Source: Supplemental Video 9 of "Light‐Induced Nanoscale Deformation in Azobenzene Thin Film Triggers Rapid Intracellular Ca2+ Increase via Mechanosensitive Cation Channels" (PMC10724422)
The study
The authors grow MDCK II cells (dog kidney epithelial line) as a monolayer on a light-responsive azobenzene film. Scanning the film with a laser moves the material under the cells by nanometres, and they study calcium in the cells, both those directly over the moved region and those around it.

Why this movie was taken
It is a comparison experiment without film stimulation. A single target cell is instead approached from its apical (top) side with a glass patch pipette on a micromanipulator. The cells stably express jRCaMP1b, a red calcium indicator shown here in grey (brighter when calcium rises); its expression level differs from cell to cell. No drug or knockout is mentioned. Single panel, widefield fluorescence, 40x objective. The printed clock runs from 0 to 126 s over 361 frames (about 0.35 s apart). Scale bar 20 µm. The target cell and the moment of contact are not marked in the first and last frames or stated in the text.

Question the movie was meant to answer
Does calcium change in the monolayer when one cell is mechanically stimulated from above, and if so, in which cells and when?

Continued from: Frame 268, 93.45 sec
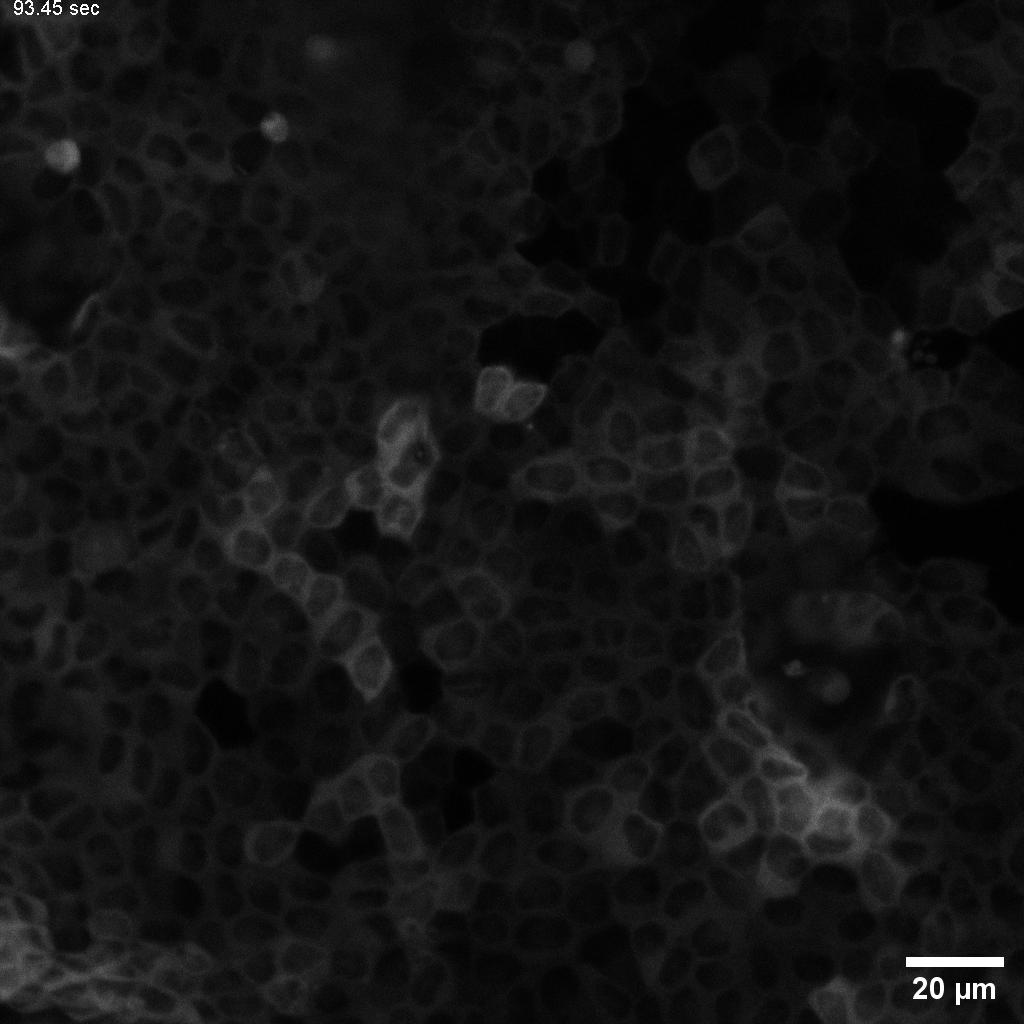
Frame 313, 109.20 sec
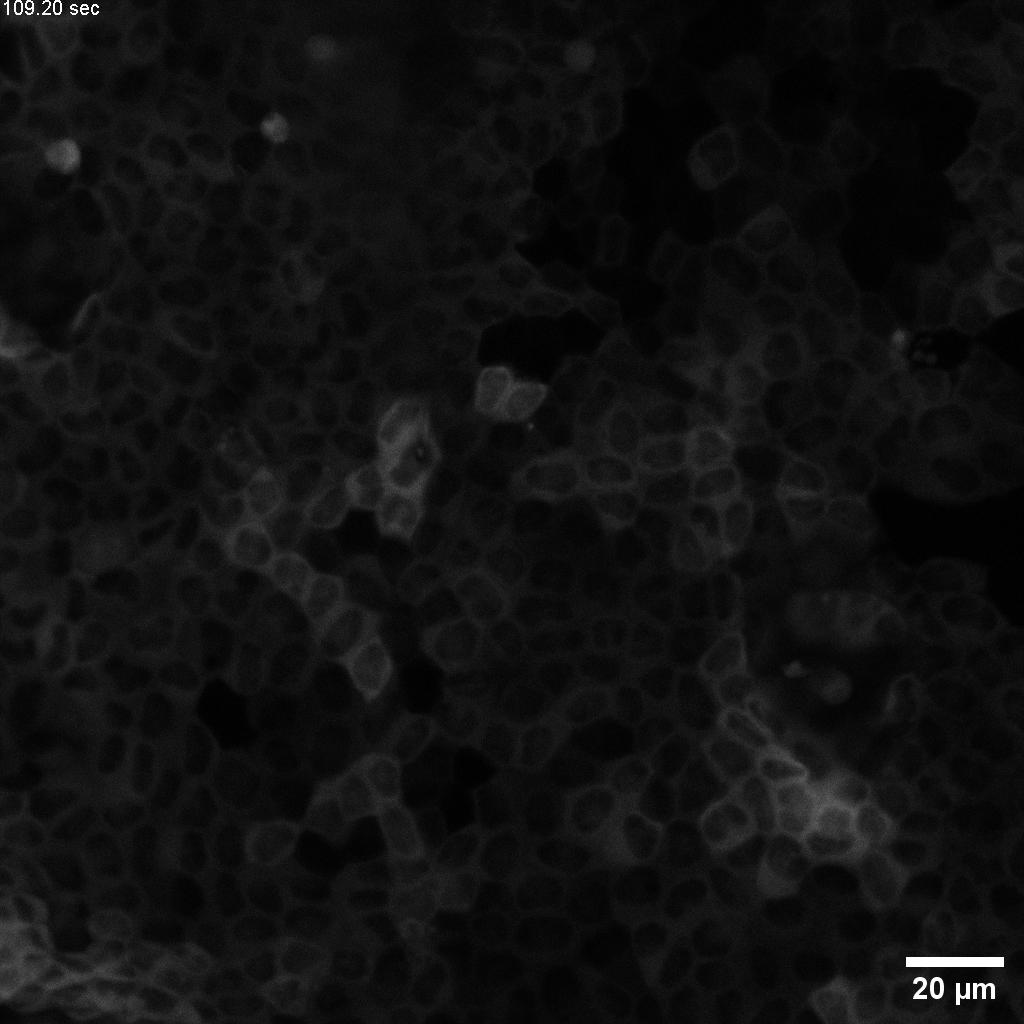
The sheet has settled near rest, and no cell starts a new calcium rise over these 16 s. The jRCaMP1b signal falls by another sixth or so, by nearly the same fraction in the chain, in the cells across the sheet and in cells the wave never reached. Such a uniform fade fits bleaching better than continued calcium clearance, though a small pump-driven tail could be hidden in it. The brightness pattern that remains, with the chain and clusters standing out, probably reflects mainly indicator expression again.

The target still carries its pit, with a bright spot inside it that holds its brightness while the rest of the cell fades, and keeps its indicator and its contacts with its neighbours about 85 s after the flare, with no sign of lysis or extrusion. The stimulus therefore produced one self-limited wave rather than sustained or repeating activity, although the tip probably still rests on the cell. The quiet alone cannot show whether the cells have regained their sensitivity, because desensitised P2Y receptors or partly refilled ER stores would look the same without a second touch.

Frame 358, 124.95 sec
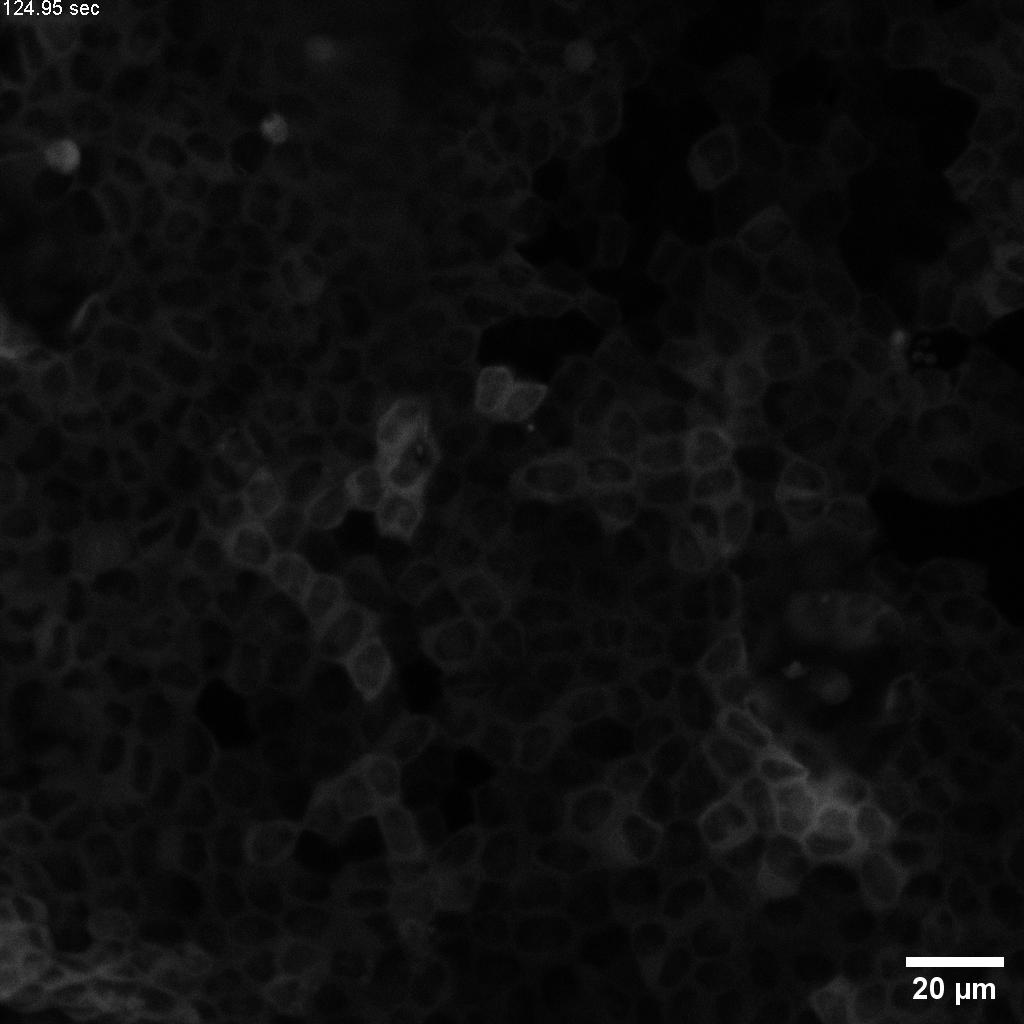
The sheet stays at rest through the end of the recording: no cell starts a new calcium rise, and responding and unreached cells lose the same fraction of their jRCaMP1b signal, about a sixth, so bleaching probably explains nearly all of it. Calcium entry and pumping are probably balanced again, although an uncalibrated single-wavelength indicator cannot show that each cell has returned exactly to its starting level.

The target keeps its pit, its indicator and its contacts with its neighbours about 100 s after the flare. The spot inside the pit is now about as bright as the cell's nuclear region, which fits a little cytoplasm held at the tip. The cell has not visibly lysed or been extruded, though a small tear that resealed early remains possible.

Over the whole movie, one probable apical contact raised calcium first in the target, then in cells broadly farther away, and nearly all recovered within about 45 s without a second wave, although the tip probably stayed down. Relay by ATP and P2Y receptors remains the likelier explanation. Separating it from gap-junction spread would need an ATP-degrading enzyme such as apyrase, or P2Y and gap-junction blockers.

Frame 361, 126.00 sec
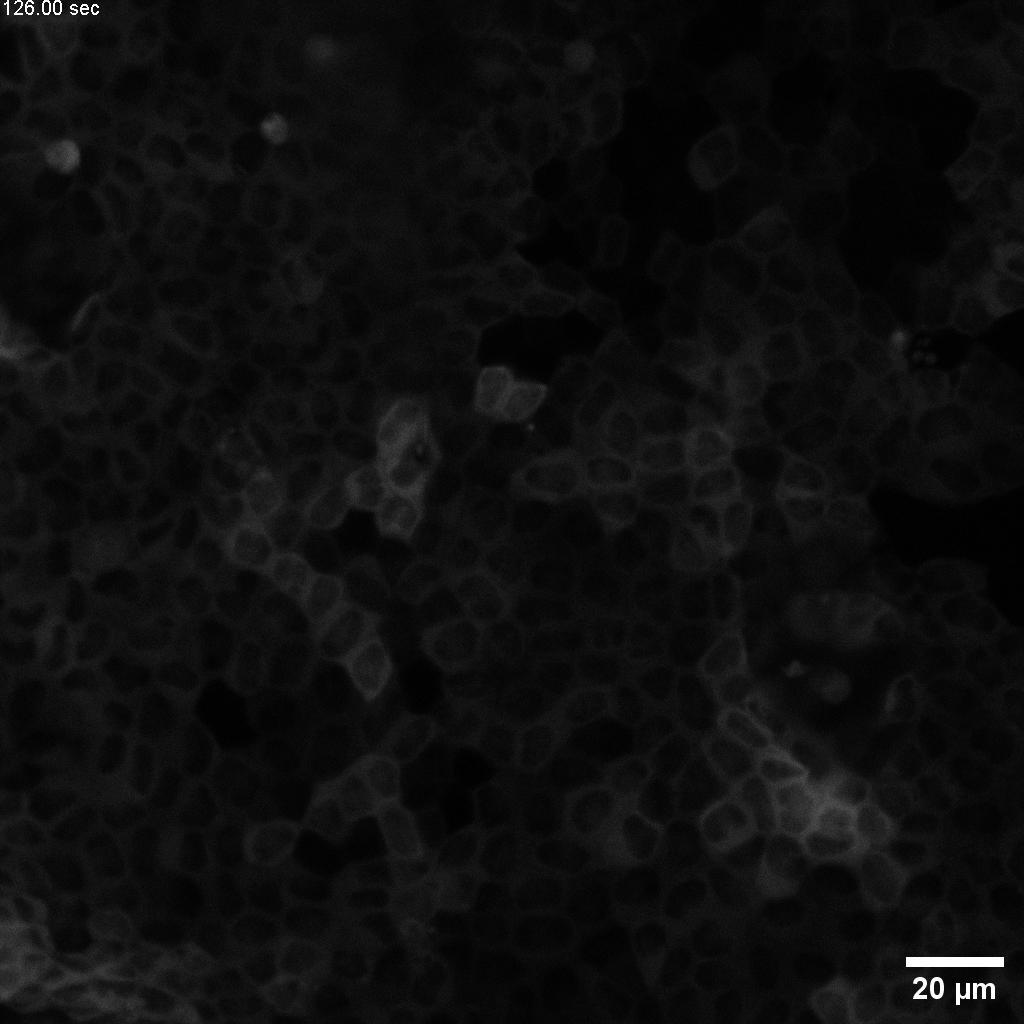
The sheet ends the recording at rest: over this last second no cell changes its jRCaMP1b signal by more than about the flicker between frames, and no rise starts in the target, its touching neighbours or the cells the wave crossed. One second is too short to show slow pumping or bleaching, so it only confirms that no second wave is beginning.

The target still has its pit and the small bright spot within it, and keeps its indicator and its borders with its neighbours. The wave therefore died out without visible loss of the cell that probably started it. The blurred outline of the pipette still points at this cell, so the pit is more likely a tip still pressing than a dent left behind, although withdrawal and the recovery after it remain unseen. The clusters that stand out now are largely those that were bright before the stimulus, which supports uneven indicator expression as the main source of the remaining contrast. Whether these cells could respond to another touch remains untested.

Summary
Epithelial cells keep cytosolic calcium low with SERCA and plasma-membrane pumps. In other work, mechanical loading admits calcium through channels or membrane tears, and IP3-driven ER release, gap junctions or released ATP can spread the signal. Here the MDCK sheet stayed quiet while a blurred wedge, probably the pipette out of focus above it, moved into place by about 19 s. At about 22.5 s the wedge shifted again and a small dark pit appeared over one cell's nucleus, and that cell's calcium rose by 23.1 s. Touching neighbours followed at about 25.5 s, cells about 45 µm away by 28 s, about 60 µm by 30 s and 80–85 µm by about 40 s. The front slowed from roughly 7 to 2–3 µm/s and stopped at about 75–90 µm. Most responders were back near baseline by 65–70 s, the target and its touching neighbours by 80–90 s, without a second wave. By 126 s jRCaMP1b had lost about 70% of its starting signal even in cells that never responded, probably by bleaching, so exact recovery cannot be shown.

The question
Yes: calcium rises in the probable target first, then in its touching neighbours and in cells broadly farther away, before falling again. The frame at 0.00 sec gives the baseline. Frames between 22.4 and 30.45 sec show the pit, the flare and early spread, and those up to about 43 s show the outer recruitment. At 61.95 sec most responding cells have nearly recovered.

The movie clearly shows a multicellular response and links it fairly well to the stimulus. Contact is unmarked and the glass is seen only as blur, but the blur tapers to the target and moves as the pit forms, less than 1 s before the flare. Weak expression may hide responders, and this is one trial without a sham approach.

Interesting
1. A cell 30–35 µm from the target rose about 1 s before the cells between them, so the order was not strictly cell to cell. Diffusing ATP with uneven P2Y sensitivity could explain this; confidence is moderate, since weakly labelled cells may relay through gap junctions. In astrocytes touched with a pipette, gap junctions carry the near part of the wave and ATP the far part (PMC5640625). Test with apyrase, P2Y or gap-junction blockers, and directed flow.

2. The front slowed, the responses shrank with distance and recruitment stopped. This fits a finite messenger pulse being diluted and degraded, rather than a fully regenerative wave; confidence is moderate, because this is one wave with an unmeasured messenger. Test by varying contact force, blocking ectonucleotidases, and imaging extracellular ATP.

3. The pit lasted about 100 s with the pipette's outline unmoved, yet the target kept its indicator and neighbours, and calcium declined. The cell probably tolerates steady indentation, or resealed a small tear. From about 70 s a bright spot inside the pit held its brightness while the cell faded, perhaps cytoplasm gathering at the tip; I am confident the spot is there, but not what it is. Test with tip imaging, timed withdrawal, membrane-impermeant dye, Piezo1 knockout and a second touch.

